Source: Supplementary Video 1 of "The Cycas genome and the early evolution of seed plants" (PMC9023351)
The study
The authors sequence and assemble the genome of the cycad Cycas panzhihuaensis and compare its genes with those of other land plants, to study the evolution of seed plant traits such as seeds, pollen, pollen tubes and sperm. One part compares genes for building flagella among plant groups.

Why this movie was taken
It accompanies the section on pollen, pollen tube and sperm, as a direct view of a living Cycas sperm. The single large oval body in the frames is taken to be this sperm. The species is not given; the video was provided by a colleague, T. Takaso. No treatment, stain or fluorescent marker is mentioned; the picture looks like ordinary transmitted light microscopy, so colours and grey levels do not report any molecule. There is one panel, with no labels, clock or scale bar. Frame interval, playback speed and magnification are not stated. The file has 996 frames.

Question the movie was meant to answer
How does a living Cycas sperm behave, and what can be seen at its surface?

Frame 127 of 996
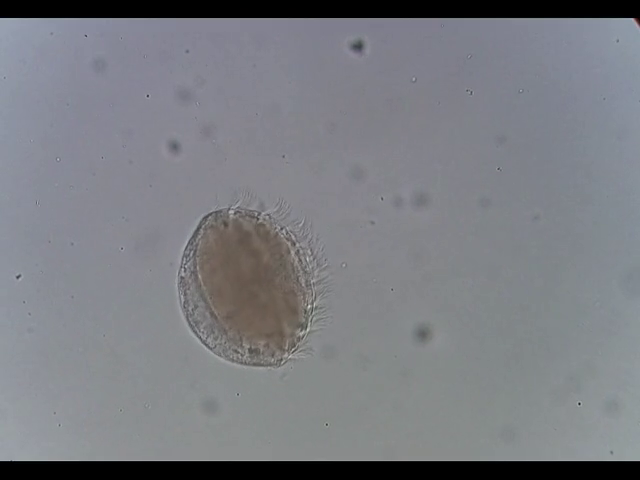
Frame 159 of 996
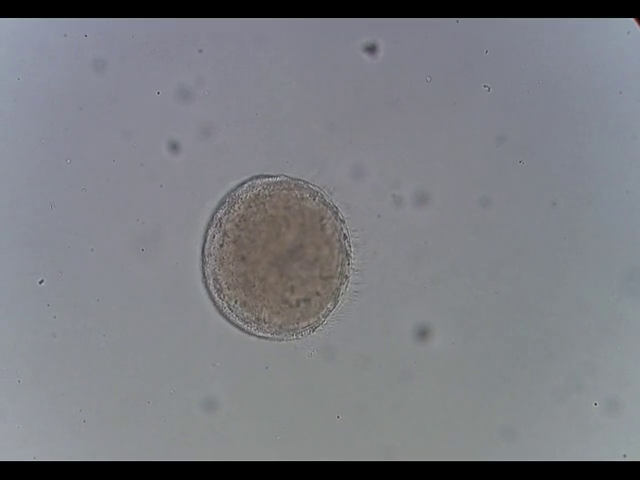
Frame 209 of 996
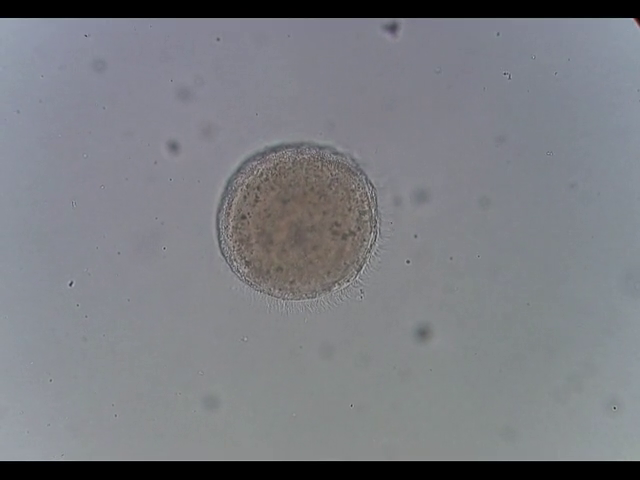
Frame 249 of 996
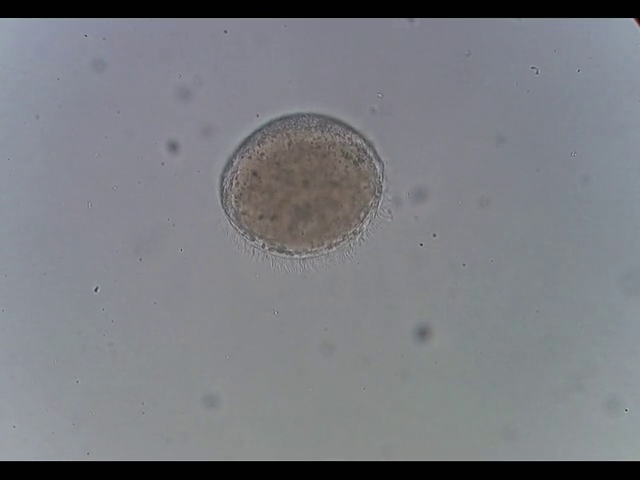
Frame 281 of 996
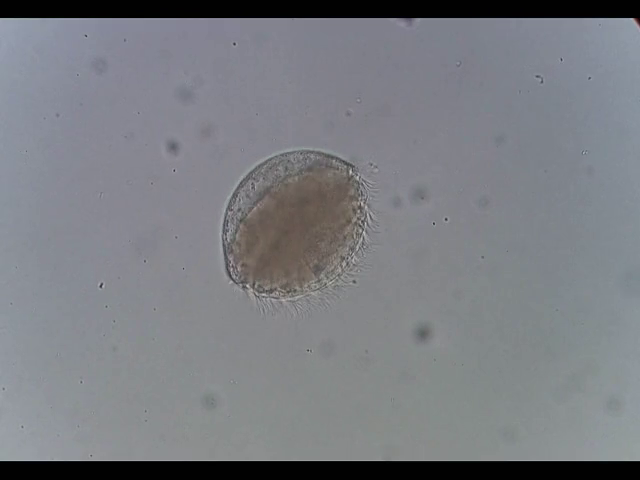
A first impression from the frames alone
The front faces away in depth more fully and for longer than it faces us, yet the cell stays near focus: possible swimming against a surface. Seen: the rear dome turns almost exactly toward us three times (near 201, 541, 919), but the apex only turns obliquely toward us (86, 398, 745). From side-view crossings, the front spends roughly 175 and then 220 frames on the far side, but only about 120-145 per pass on the near side. The average heading is therefore into depth. Inference: a front-leading swimmer pointed away on average should move out of focus over travel of several body widths, but its near face stays readable throughout. It may be held by glass and pivot against it, or the operator may refocus, or its true velocity may differ from its heading. This would change the meaning of the loop from free helical swimming to trapping at a wall.

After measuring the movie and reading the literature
Cycad sperm points away without swimming away
One tumbling cycad sperm points its front away from the viewer more than towards it, yet it returns to almost the same depth in the second and third turns, because it travels at about 45 degrees to the way its front points; whether glass also holds it there is untested.

A Cycas sperm is a large top-shaped cell with a spiral of flagella over its front. The first reader noticed that the front of this one cell spends more time, and turns more fully, on the side away from the viewer, and asked how it stays in focus if it swims where it points. Depth, glass position and refocusing were not recorded, so the proposed trapping at a wall cannot be tested here.

The orientation claim holds. The front faces away for 178, 218 and at least 192 frames, and faces us for at least 121, then 140 and 145. All three rear views are almost circular; the coil views are tilted only about 30-45 degrees. Which face is nearer is inferred from sharpness in a translucent body.

The focus claim needs amending. Between turns 1 and 2 the focal plane moved from near the cell's rim to nearer the dome surface. Between turns 2 and 3 depth repeated in 3 of 3 matched poses. The same measure detects the earlier shift.

If the cell swam along its front axis at its side-on speed, it should have receded 127-184 px between those matched poses, about one body length. It did not. The assumption that fails is that heading equals travel. In 5 of 5 fast dashes the path lies 41-53 degrees from the projected front axis (10th to 90th percentiles 37-53), and it changes side with each flip. This survives by-eye azimuths (36-53) and drift correction (50-55). A velocity fixed in the turning body frame predicts 62-69% of held-out motion, against 11% for the front axis alone.

Some results count against this account. It predicts little depth change between turns 1 and 2, where focus did shift, so it fails one of four matched pairs; it gives -13 to -40 px for another pair that looked unchanged. It also underestimates the speed spikes.

A surface remains possible. Return to one depth, and failure to follow drifting particles, suit a cell settled near glass. But it is not pinned, and simple rolling explains only 9% of its motion. Slow refocusing is not excluded.

The source paper uses the movie only as an illustration; its figure of the sperm is a drawing. The nearest opened paper tracks Tetrahymena on helices in 3D; ciliates sliding on glass are also known. No cycad sperm kinematics turned up. What is new is a single-cell case. A calibrated focus stack with known glass position, on several sperm, would settle it.

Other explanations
1. Cell settled on or near glass or the drop surface (about 45%, may coexist). For: 3 of 3 matched pairs repeat in depth while the cell shifts 31-126 px in-plane, and the cell does not follow the drift of particles. Against: it is not pinned (up to 2.8 px/frame); simple rolling explains 9% of velocity variance, within null. Rolling about the front axis on one wall would keep one side, but the sideways component switches in 5 of 5 flips (inference). Glass position unseen; settling under gravity would suffice.

2. Operator refocusing as the main cause (about 15%). For: focus did shift between turns 1 and 2, and some fixed blurred specks slowly change contrast. Against: speck A keeps its width (5.4-5.8), but if it lies on the optics this says nothing. Not excluded.

3. Free swimming along the front axis into depth (under 5%). At side-on speed (2.0-2.4 px/frame) it predicts 127-184 px of recession for the three turn 2-3 pairs; even the fitted 0.66 gives 42-51 px. The 201/541 shift alone has the size and could have the sign it predicts at low speed (-38 px), so this pair is not against it.

4. Near and far faces confused (about 15%). Reverses the sign of the bias; the heading-travel mismatch in the image plane remains.

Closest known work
Nearest opened: PMC8531007 (passages), Tetrahymena tracked in 3D swims along right-handed helices. Same: a ciliated cell on a turning path. Differs: depth measured, another organism. What is left as new: the oblique travel and its side switching in one cycad sperm.
PMC6284593 (passages): Paramecium and Tetrahymena slide on glass because touching cilia stall; Paramecium axis about 9 deg to the wall. Differs: steady shallow angle, no tumbling past end-on.
PMC4541324 (passages): Paramecium in thin films meanders with abrupt turns. Differs: wall collisions and avoidance reaction.
PMC9726676 and PMC6305574 (passages): gymnosperm fertilization fluids; mention swimming sperm, and sperm stopping within 5-10 min in sucrose, but no kinematics in the passages read.
Not opened, abstract only: PMC3794946 (Tetrahymena entrapped at water-air interface), PMC5070036 (swirling squirmer model of Volvox).
No paper on cycad sperm kinematics was found in the openly licensed set; older cycad literature (Ikeno, Norstog, Takaso 2013) was not available.

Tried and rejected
Median background with brown-pigment offset as heading: biased by the cell's own ghost, replaced. First re-segmentation: no output. Averaged margin profile: outer bins NaN, fringe widths unusable; only core and rim kept. Rim sharpness alone as depth: confounded by pose, replaced by matched poses and ring position. Simple wall rolling (R2 0.09) and front axis plus rolling (0.225): within nulls. Single precession axis: plane fits differ between turns, so no helix pitch is claimed. Reporting Summary search gave nothing usable.

